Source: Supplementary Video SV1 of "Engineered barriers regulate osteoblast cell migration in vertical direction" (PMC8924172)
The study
The authors mould transparent PDMS platforms with barriers (steps) 1 to 25 µm tall, some with guiding patterns on the lower surface, and film MC3T3-E1 mouse osteoblast cells on them to study cell migration in the vertical direction.

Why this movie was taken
It is part of the basic description of how cells behave when they encounter a barrier, here 5 µm tall. Live, unstained cells are seen in time-lapse microscopy, with no fluorescent marker. Three panels, (a) to (c), are placed side by side on a page with printed text. In panel (a) the labels mark the raised surface, left ("Top"), and the lower surface, right ("Bottom"); the dark, nearly vertical line between them is the barrier edge. The other panels have the same layout. The roughly horizontal stripes on the lower surface are a grating (ridges 5 µm wide, 5 µm apart, 1 µm thick). Images were taken every 5 min; each panel has its own clock, starting at 0 min and ending at 325 (a), 355 (b) and 370 min (c). Scale bars 20 µm.

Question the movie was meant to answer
What does a migrating cell do, in each panel, when it encounters the barrier?

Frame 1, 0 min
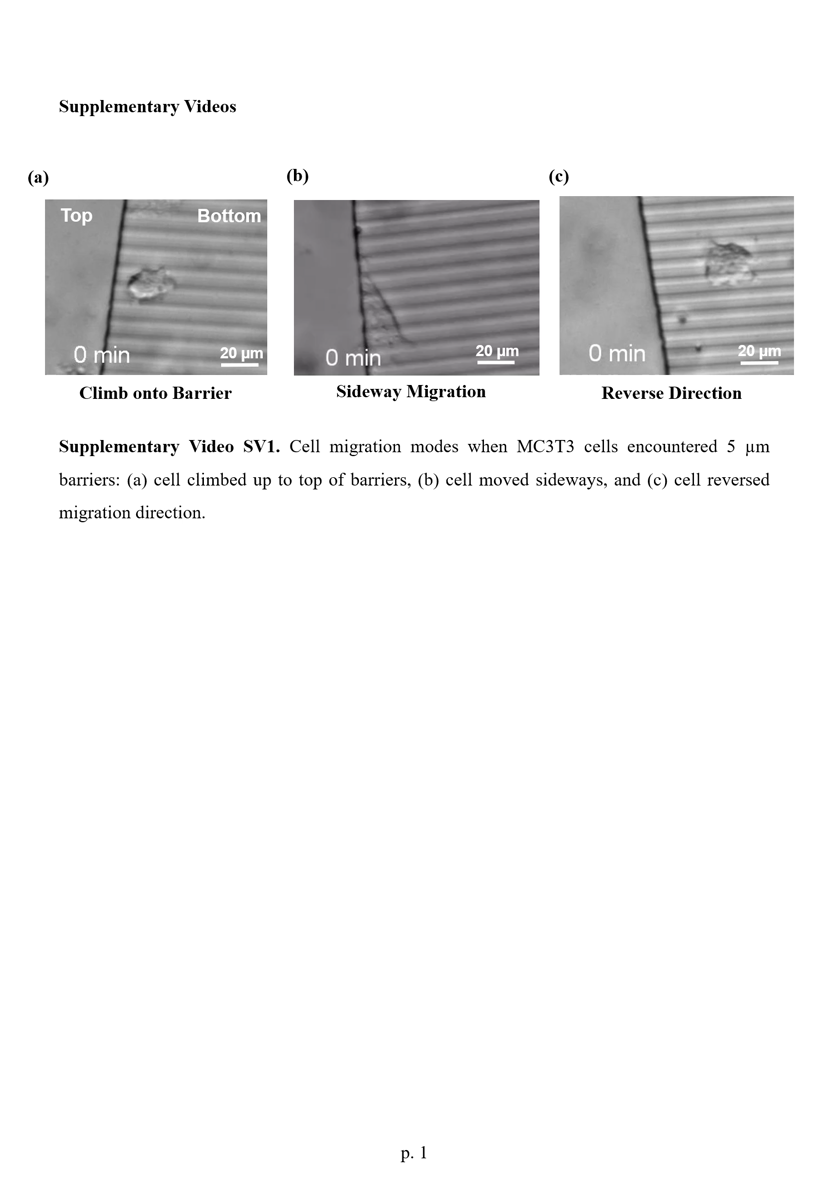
Each panel follows an MC3T3-E1 cell, a mouse pre-osteoblast that crawls by cycling adhesion and contraction. From other work on such cells, actin polymerisation pushes out a lamellipodium, integrins anchor it through focal adhesions to adsorbed matrix proteins, and myosin II pulls the body forward and releases the rear. On PDMS gratings 1 µm deep, MC3T3-E1 cells migrated at a mean angle of only 17° to the ridges (PMC7672072). Here the ridges run roughly towards the wall, so they probably favour travel to and from it. The 5 µm step interrupts the flat adhesive surface: to climb, a cell must bend its front up the wall, find anchorage there or on top, and haul its body and nucleus after it. The test is whether it does so, turns along the wall or retreats.

All three cells begin on the lower surface, at different stages of approach. In (a) a compact cell, about 25 µm long, sits a few micrometres short of the wall. In (b) the cell already lies against it, spread as a wedge whose straight free edge runs obliquely across the ridges, suggesting a cortex under tension between anchored ends. In (c) a cell with a ragged outline is still nearly 30 µm away. One still frame cannot show polarity or direction; the printed outcomes remain to be seen.

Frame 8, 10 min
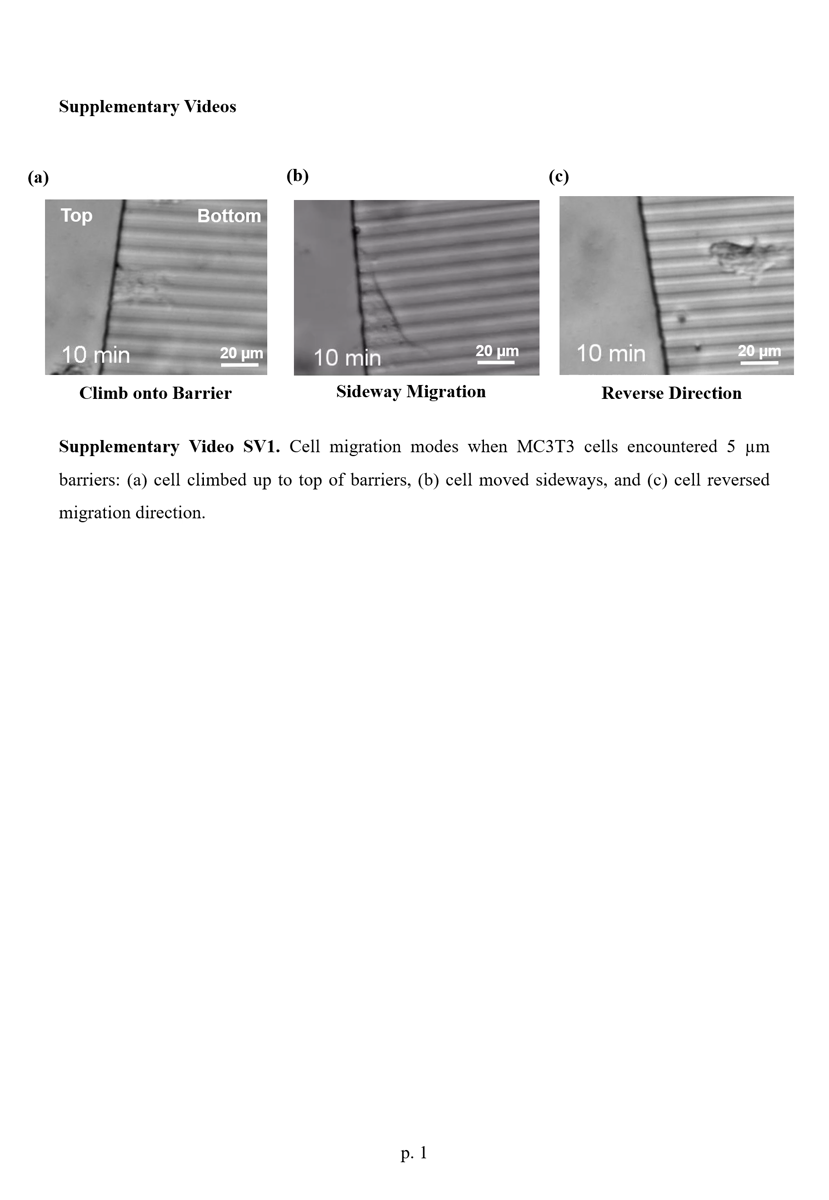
The cell in (a) turns from a compact, raised body into a thin sheet that reaches the base of the wall. It is still thick and refractile at 5 min, but by 10 min it is a faint, flat patch touching the barrier, with no visible part on top. Fast flattening like this probably reflects lamellipodial spreading, with new adhesions pulling the cell down onto the ridges. A focus shift could add to the loss of contrast, but the grating looks much the same.

The cell in (c) elongates along the ridges, from about 27 to 42 µm. Its wall-side end hardly moves while the opposite end extends, so the growth points away from the barrier. This fits contact guidance by the grating, but the cell has not touched the wall, so it is not yet a response to contact.

The wedge-shaped cell in (b) holds its place against the wall with its taut free edge nearly unchanged, suggesting stable anchorage.

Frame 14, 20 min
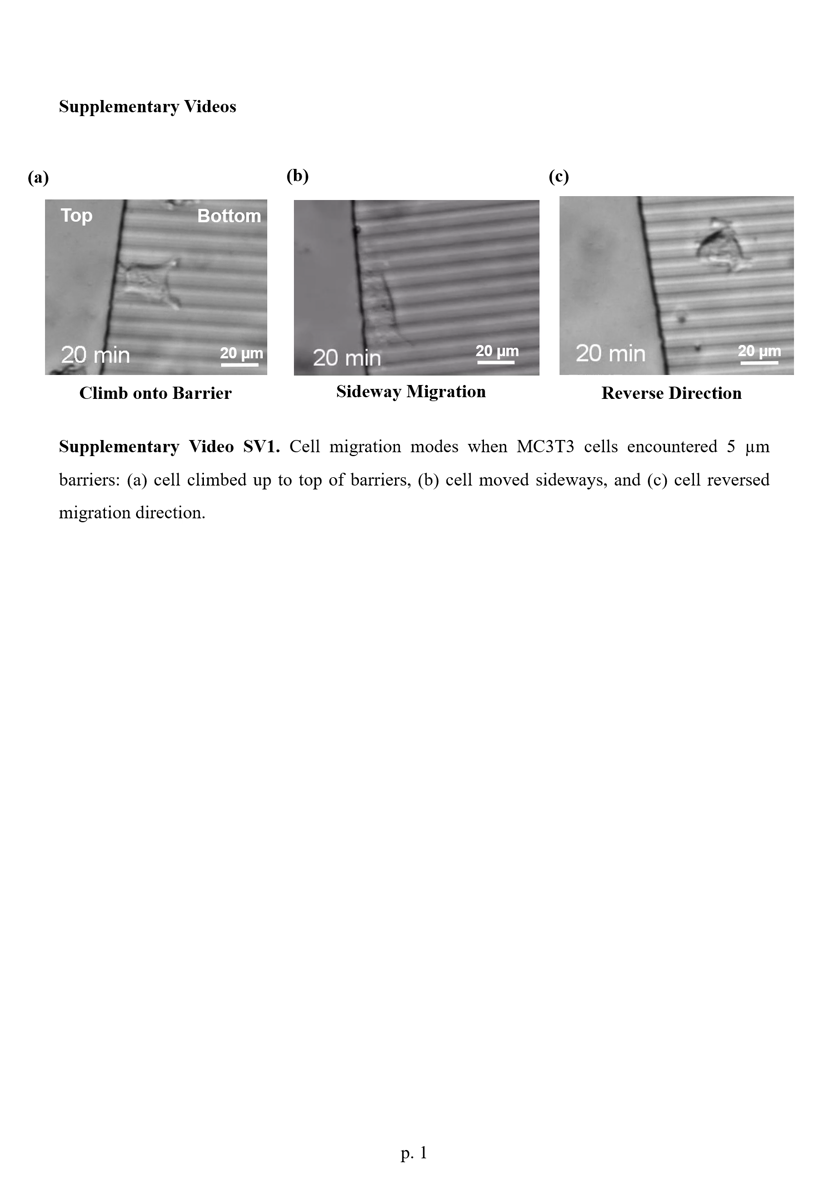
The cell in (c) gathers itself toward the barrier. Its far end withdraws by roughly 19 µm while its wall-side edge advances about 7 µm, leaving a compact, roughly triangular cell that spans several ridges. Rear adhesions have probably released under myosin II contraction. The earlier extension away from the wall was therefore transient, which weakens my contact-guidance reading; the cell is still some 25 µm short of the wall.

The cell in (a) stays in contact with the wall and regains a sharp outline, with inward-curving sides and two pointed corners trailing along the ridges. That shape suggests a contractile cortex pulling between anchored corners. Its fading at 10 min was either brief thinning or partly focus. Nothing is visible on top yet.

The cell in (b) reshapes into a band along the wall. Its free edge swings closer to parallel as the outlying tip retracts and the opposite end broadens, so its anchorage is less fixed than I suggested. This is realignment, not yet clear sideways travel.

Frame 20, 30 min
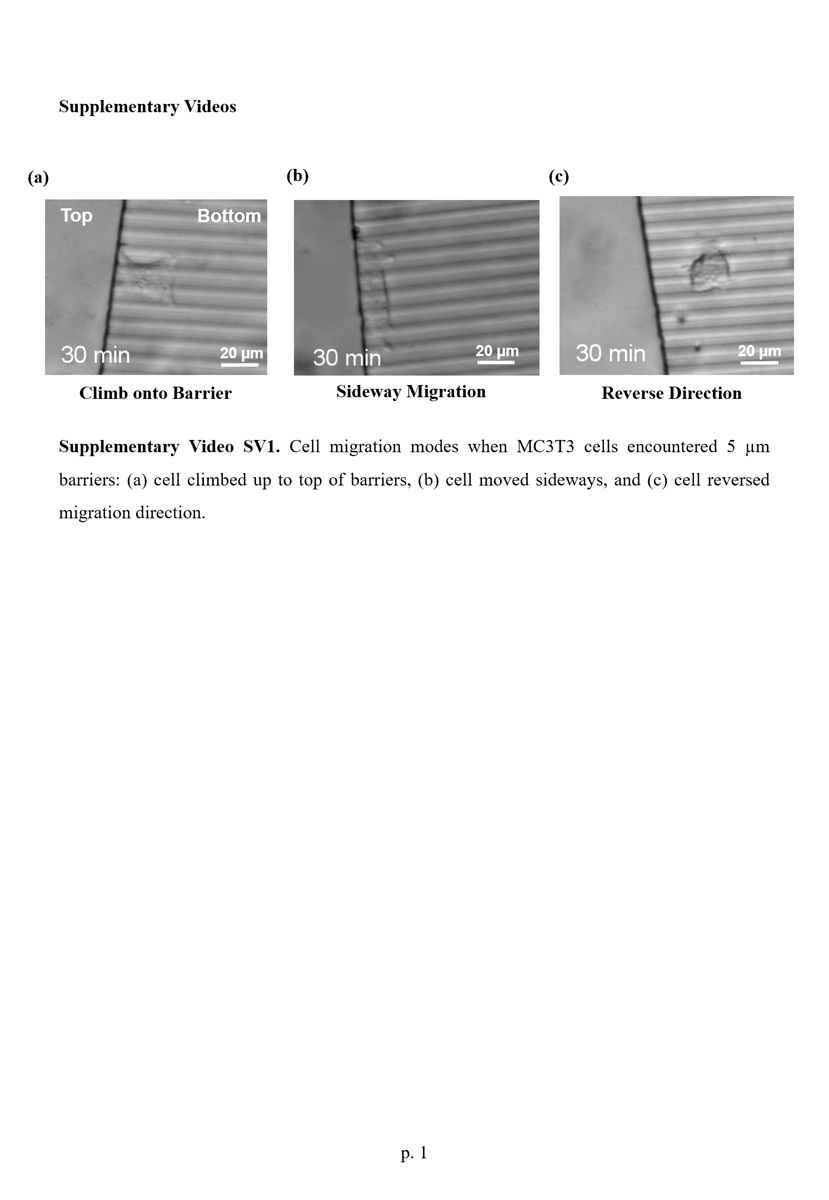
The cell in (c) now travels across the grating. Its body shifts roughly 13 µm over the ridges, nearly parallel to the wall, and only about 7 µm closer to it, passing through a blocky, many-ridged shape before rounding into a compact dome. Ridges 1 µm high therefore guide this cell weakly, although such ridges align most MC3T3-E1 cells in other work (PMC7672072). It probably probes neighbouring ridges with short protrusions and contracts towards those that hold. It still has not met the barrier.

The cell in (b) lengthens along the wall. One end extends roughly 10 µm along the base of the step, while the oblique tip at the other end pulls in and leaves a straight free edge almost parallel to the barrier. This is the first clear sideways protrusion, although the body has not yet followed.

The cell in (a) widens its contact with the wall and loses some contrast, but it keeps one inward-curving side and its pointed outer corners. A fine process at the wall-side corner grips the base farther along. The cell is therefore probably still taut between anchored corners while it rebuilds its hold at the wall. No protrusion is visible on top.

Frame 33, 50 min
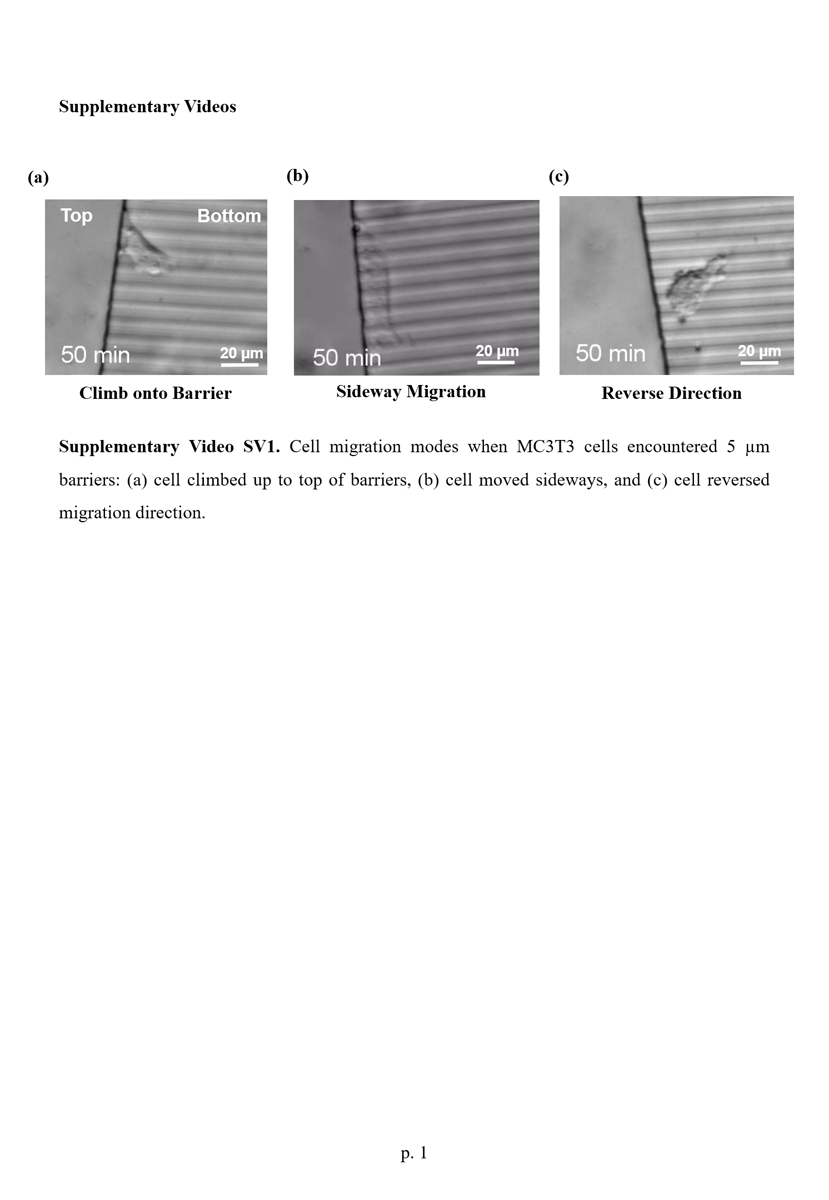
The cell in (c) polarises and makes its approach to the wall. From a dome about 20 µm across it stretches by 40 min into an oblique spindle of roughly 40 µm, its broad end leading toward the barrier and a narrow tail trailing. A fine process nearly reaches or touches the step at 45 min, and by 50 min it is gone, leaving the front some 5-8 µm short. It may be a brief probe that found no lasting anchorage, but this is not yet a reversal.

The cell in (a) shifts along the wall before any climbing. It narrows into a spindle of about 55 µm, with one tip held farther along the barrier, then shortens to about 35 µm as its tail withdraws toward that tip. Contraction against the wall-side adhesion probably releases the rear. Nothing is visible on top.

The cell in (b) keeps its band along the wall and extends one corner roughly 10 µm outward along a ridge. This is spreading, without clear net sideways travel.

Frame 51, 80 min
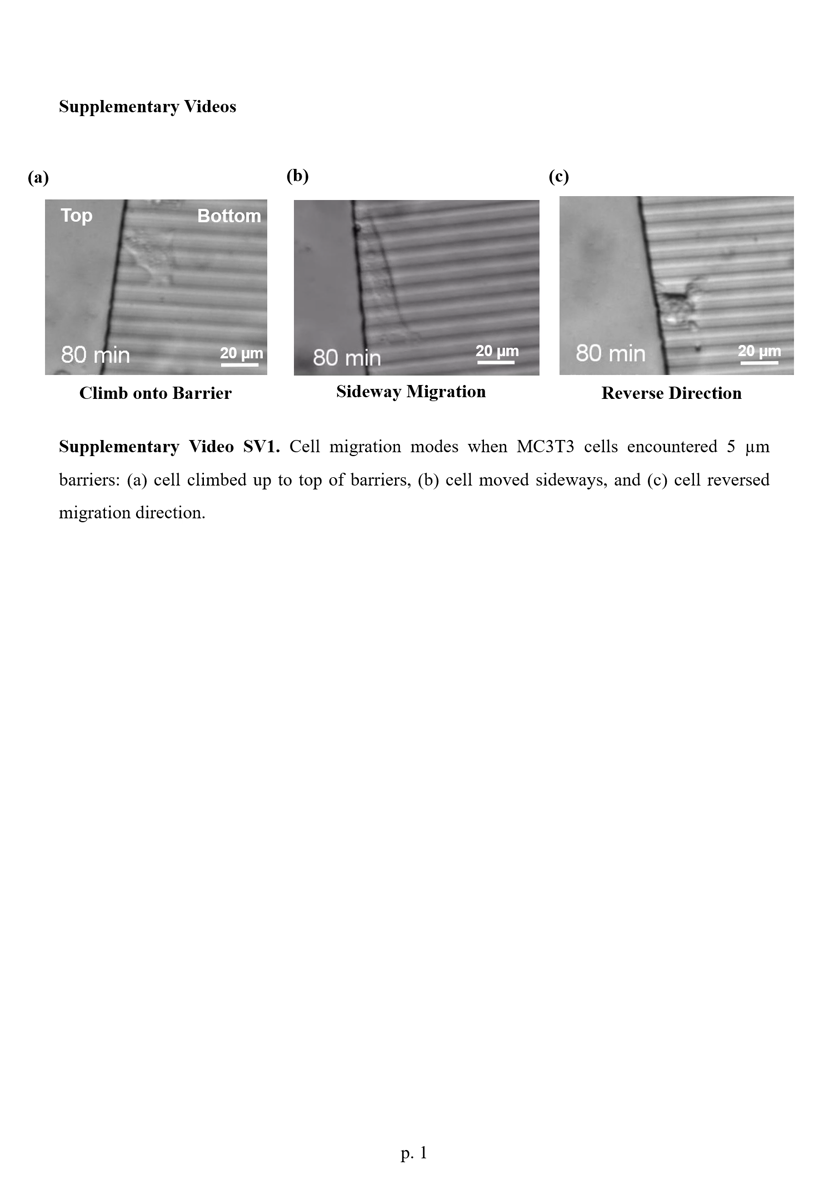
The cell in (c) repeatedly tests the wall. It comes within a few micrometres at 55 min, where a short process may touch, then draws back to a gap of roughly 10 µm and stretches to about 40 µm nearly parallel to the step. By 80 min it has contracted again and its body rests against the base of the wall, with a process still trailing outward. Protrusion, weak anchorage and myosin-driven retraction probably explain these cycles; the retreat at 60 min was not a lasting reversal.

The cell in (a) contracts into a compact, refractile body about 15 µm across by 65 min, a few micrometres off the wall, then spreads thin again by 80 min. It has probably lost its wall-side adhesion and rebuilt its hold on the ridges, so that contact was not a committed climb. It has not divided, and nothing is visible on top.

The cell in (b) tapers at one end and pulls its free edge into a taut oblique line about 60 µm long. Its outer corner stays put, suggesting tension between anchored ends, without net sideways travel.

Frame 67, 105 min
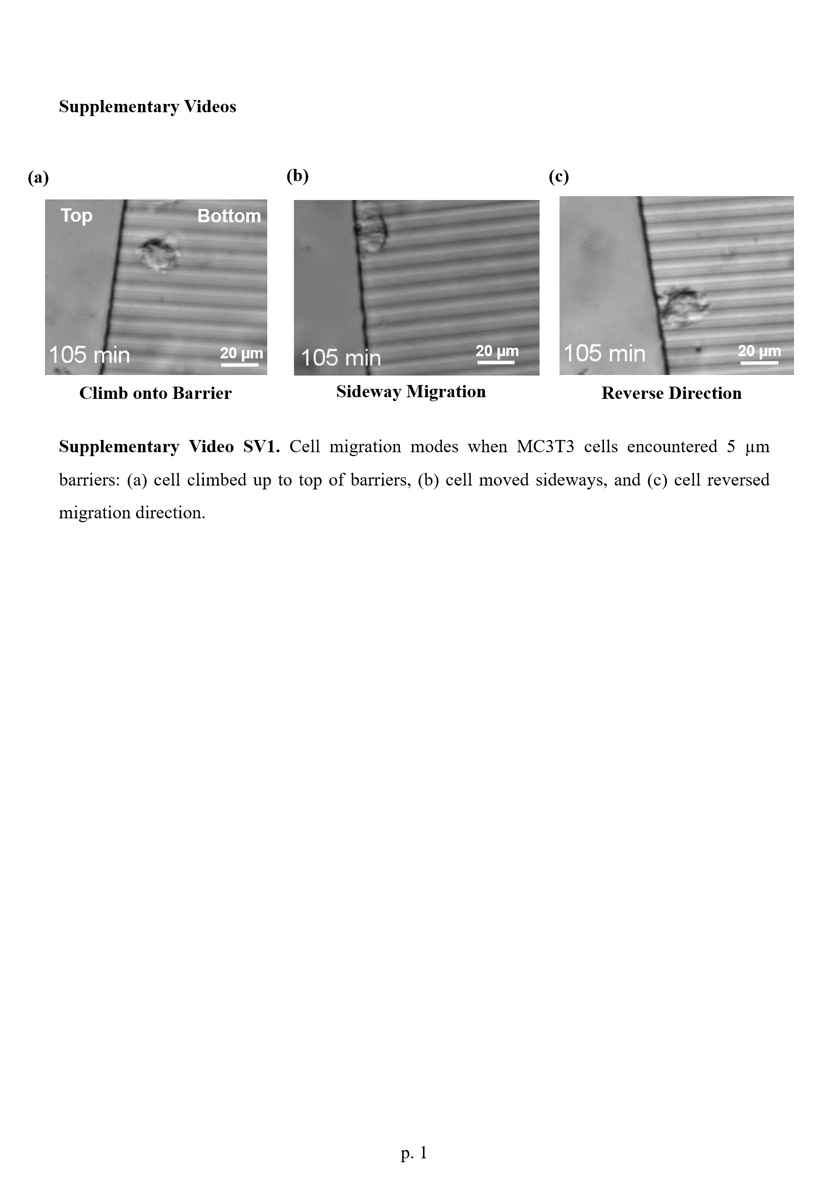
The cell in (b) makes its first clear net movement along the wall by collapsing onto one end. It remains a long, thin band until 100 min, with its free edge drifting slightly and its narrow end reaching the border of view. By 105 min it is a compact, refractile body about 16 µm wide at that narrow end, still against the barrier and partly out of view. The broad end has withdrawn some 45 µm within 5 min, so the outer corner that held at 80 min was only temporarily anchored. Its adhesions probably failed under myosin II tension, letting the stretched cell recoil toward the surviving anchor. Rounding before division is possible, but one frame cannot show it.

The cell in (a) stays thin until about 95 min, then gathers into a dome roughly 22 µm across, about 10 µm from the wall: another retreat, with no attempt at climbing visible.

The cell in (c) stays close to the base of the wall, broadening and reshaping its processes. Its body briefly loosens to a gap of about 8 µm at 90 min and is back in contact by 95 min, so this is not yet a reversal.

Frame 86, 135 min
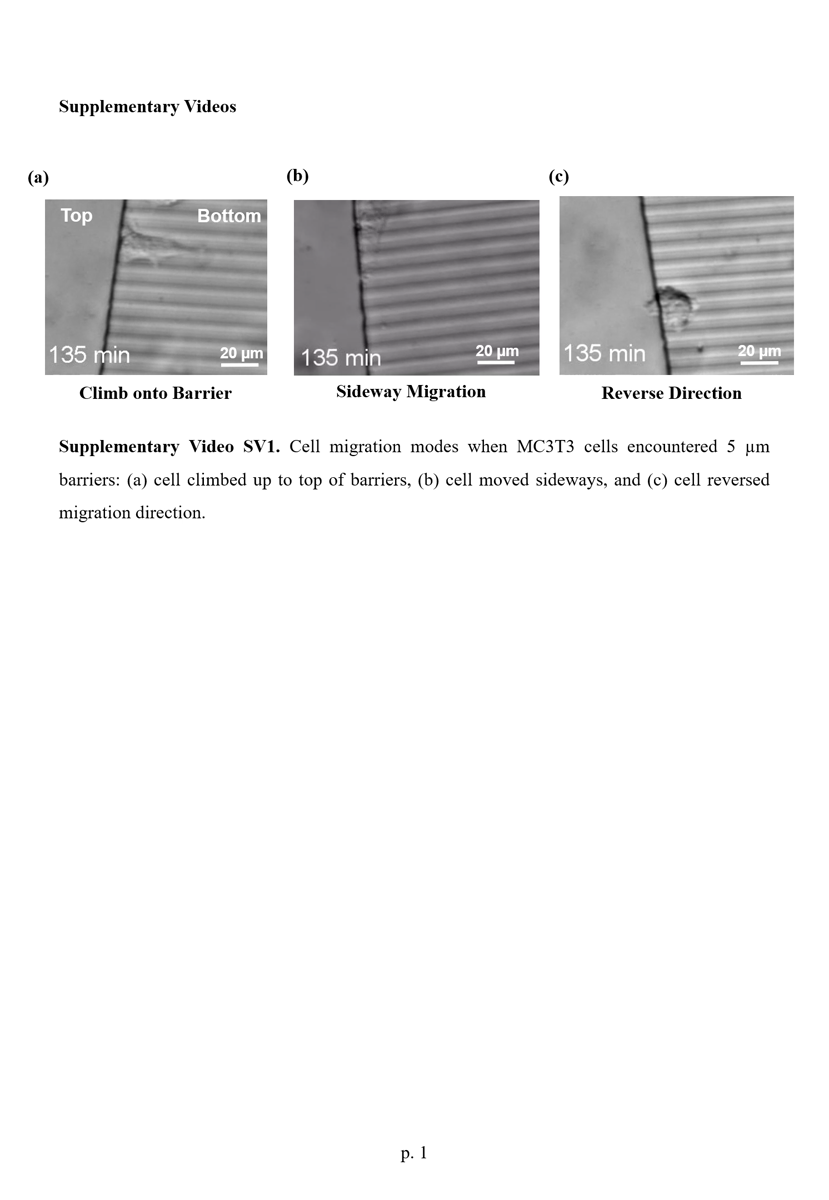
The cell in (c) gets part of itself over the step, the first in any panel to do so. It stays compact at the base of the wall to 125 min and stretches along it at 130 min. By 135 min its body is pressed against the barrier, with a short process reaching about 6 µm past the edge. A protrusion has probably bent up the wall and is testing the top, but most of the cell remains below, so this is not yet a climb.

The cell in (a) repolarises toward the wall. It remains a compact body until about 120 min, then elongates along the ridges. By 135 min a broad front, roughly 20 µm wide, lies along the barrier with a thin tail behind, about 40 µm in all. Its retreat was therefore temporary; nothing is visible on top.

The cell in (b) flattens again from 110 min while still partly out of view. From 125 min it sends a narrow strip back along the base of the wall, until about 30 µm of it shows at 135 min, twice as much as at 105 min. Such quick respreading, without visible daughters, favours recoil over mitotic rounding. The new strip points back toward the place it left, so the collapse has not yet become sustained sideways migration.

